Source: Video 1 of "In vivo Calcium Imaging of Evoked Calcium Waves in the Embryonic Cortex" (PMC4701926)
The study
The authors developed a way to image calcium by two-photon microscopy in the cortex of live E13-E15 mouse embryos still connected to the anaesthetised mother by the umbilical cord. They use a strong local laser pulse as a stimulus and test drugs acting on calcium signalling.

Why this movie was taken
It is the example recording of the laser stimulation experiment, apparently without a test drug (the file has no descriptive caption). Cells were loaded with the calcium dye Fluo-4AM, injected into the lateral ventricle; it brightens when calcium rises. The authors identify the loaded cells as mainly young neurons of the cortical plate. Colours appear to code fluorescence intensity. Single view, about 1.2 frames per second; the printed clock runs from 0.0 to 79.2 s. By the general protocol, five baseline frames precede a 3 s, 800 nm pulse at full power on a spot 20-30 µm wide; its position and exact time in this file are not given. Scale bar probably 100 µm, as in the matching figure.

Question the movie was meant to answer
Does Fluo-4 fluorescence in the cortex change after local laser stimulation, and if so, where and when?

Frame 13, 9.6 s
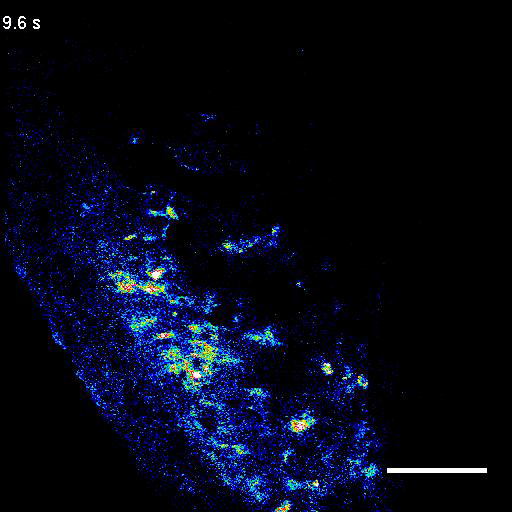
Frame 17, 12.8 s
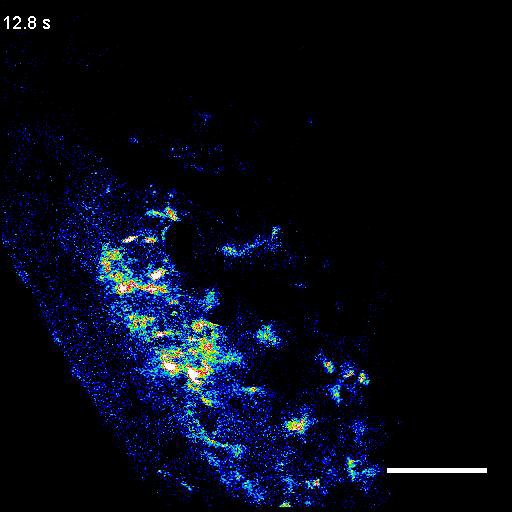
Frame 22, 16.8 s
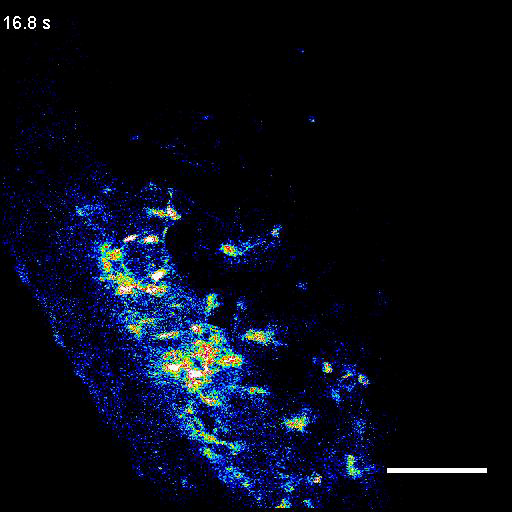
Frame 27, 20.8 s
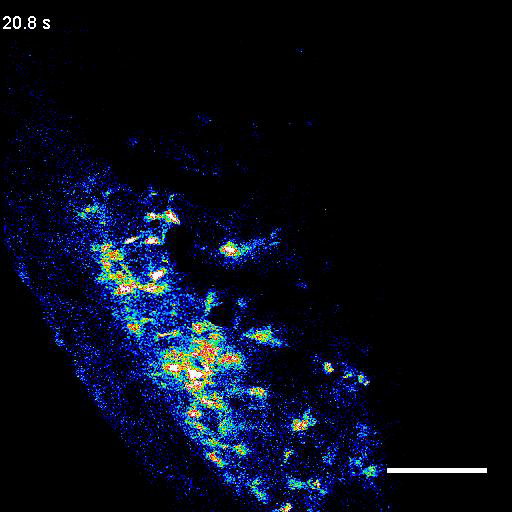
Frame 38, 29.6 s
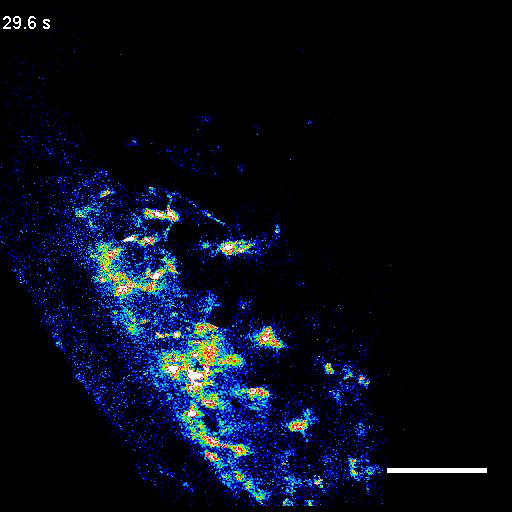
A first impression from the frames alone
The calcium wave crosses nearly 200 µm without obvious slowing, so it is probably regenerated on the way. Seen: cells switch on in order of distance, at about 85 µm by 12-13 s, 100 µm by 17-18 s and 175-195 µm by about 25 s. The notes fit this at roughly 9 µm/s (7-11). Established: a messenger that only diffuses from one site should slow with distance, and damage waves in skin were reported to slow and stop within about 70 µm (cited in the notes). Inference: young cortical cells may relay the signal, by renewed ATP release or by gap junctions, so that a small injury informs a large patch of the embryonic cortex. The data are few and clipped, so mild slowing is not excluded.

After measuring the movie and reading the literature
Injury calcium wave spreads steadily; relay not proven
After one laser injury in the cortex of a living mouse embryo, 44 measured cell regions lit up in order of distance at about 7-14 µm/s with no detectable slowing, but the timing within 150 µm cannot tell a relayed signal from one that simply diffuses.

Two tests the claim needs are lacking. No drug recording or second movie is available to test relay, and within 150 µm the timing does not settle whether the front slows.

What is seen: a laser pulse in this one embryo sets off a calcium rise that moves outward through loaded cells. The target is visible as a patch about 21 µm in radius that loses its dye signal between frames 10 and 11. Cells flanking it brighten first, on both sides, then farther ones. In 44 regions beyond 25 µm, arrival correlates with distance (0.82-0.86); 36 of 44 lie within 3 s of a straight line. The pace is 7-14 µm/s depending on criterion, range and assumed target, so the first reader's 9 µm/s and ordered arrivals hold.

No slowing is detected, but slowing is not excluded. With all 44 regions a line is clearly better than distance-squared, wherever the target is placed within 15 µm. Much of that strength comes from five regions beyond 150 µm, where cells rise nearly together while the tissue shifts. With the remaining 39, the lean to a line is weak: distance-squared truth would produce it in 3-8% of simulations, and moving the target can reverse it. The upper side hints at slowing, the lower does not.

Regeneration is untested. Rises become slower with distance, which hints at a fading carrier, but the fall in amplitude is not significant in the 30 least-clipped regions, so it does not rule relay out. In cultured astrocytes, a wave of similar pace and reach was attributed to ATP flowing passively from a releasing centre. Sustained release with partial cell-to-cell spread is my best account; full relay and pure diffusion both remain possible.

The source paper reports the wave, a mean reach of 273 µm, its reduction by suramin to 88 µm and its enhancement by caffeine, and plots half-rise times by distance. All four figures were opened. Rough readings of Figs 2 and 4 give about 8-12 µm/s. The stated 119 µm/s is about ten times faster than those figures and this movie; I found no explanation.

The reach is thus known, the steady pace is a modest new detail in one recording, and relay is a hypothesis. Unclipped stacks with a known pulse time, plus apyrase and gap-junction block, would decide.

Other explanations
1. Fully regenerated wave (ATP-induced ATP release or gap-junction IP3). About 28%. For: linear timing over 44 regions; mild linear lean within 150 µm; near-constant pace in Fig. 2C (by eye); no sure amplitude fall in least-clipped regions. Against: slower rise with distance; lean undecided within 150 µm; far points affected by motion. Needed and not possible here: apyrase, gap-junction block, direct ATP imaging.

2. Purely passive diffusion. About 14%. For: nearly as good within 150 µm; variable thresholds could straighten the front (inference). Against: worse with all cells at every D tried; distance-squared truth reproduces the <150 µm result in only 3-8% of simulations.

3. Motion or focus drift. Under 3% for the whole wave (near cells switch on individually, non-responding regions stay flat); perhaps 40% for points beyond 170 µm.

4. Pulse bleed-through. Under 1%: arrivals spread over more than 10 s.

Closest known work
PMC4701926 (opened): same wave, reach and ATP-receptor dependence; no front-shape test. Nearest paper.
PMC5640625 (opened at passages): nearest on mechanism. Cultured astrocytes, 22.6 then 9.3 µm/s, radius about 201 µm; distal part attributed to passive ATP flow, not relay. Differs in cell type, culture and mechanical stimulus. It cites modelling proposing partial regeneration (Macdonald 2008; I could not open PMC2605401, the id I tried from memory).
PMC3963930 (opened at passages): keratinocyte waves stop after about five cell diameters; ATP diffusion plus gap-junction IP3.
PMC3629559 (opening of abstract only): Drosophila wound flash over several cell rows by gap junctions.
Weissman 2004: cited by the source, not opened.
Left as new: only the per-cell timing in one embryonic recording, showing about 10 µm/s without detectable slowing.

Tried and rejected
Motion or focus artefact: rejected for near cells, not for the farthest. Pulse light: rejected by arrival times. Free exponent: too wide (0.67-1.17 all; 0.82-1.97 within 150 µm). Instantaneous diffusion: poor at tissue-like D; continuous diffusion not rejected within 150 µm. By direction: lower side exponent below 1 (far cells), upper side 1.5-1.9 (mild slowing), both with wide intervals. Power test within 150 µm: undecided. My first argument that amplitude clearly falls with distance was weakened: not significant in the 30 least-clipped regions. Limits: one recording, approximate colour decoding, clipping, uncertain pulse time, regions not proven to be single cells.

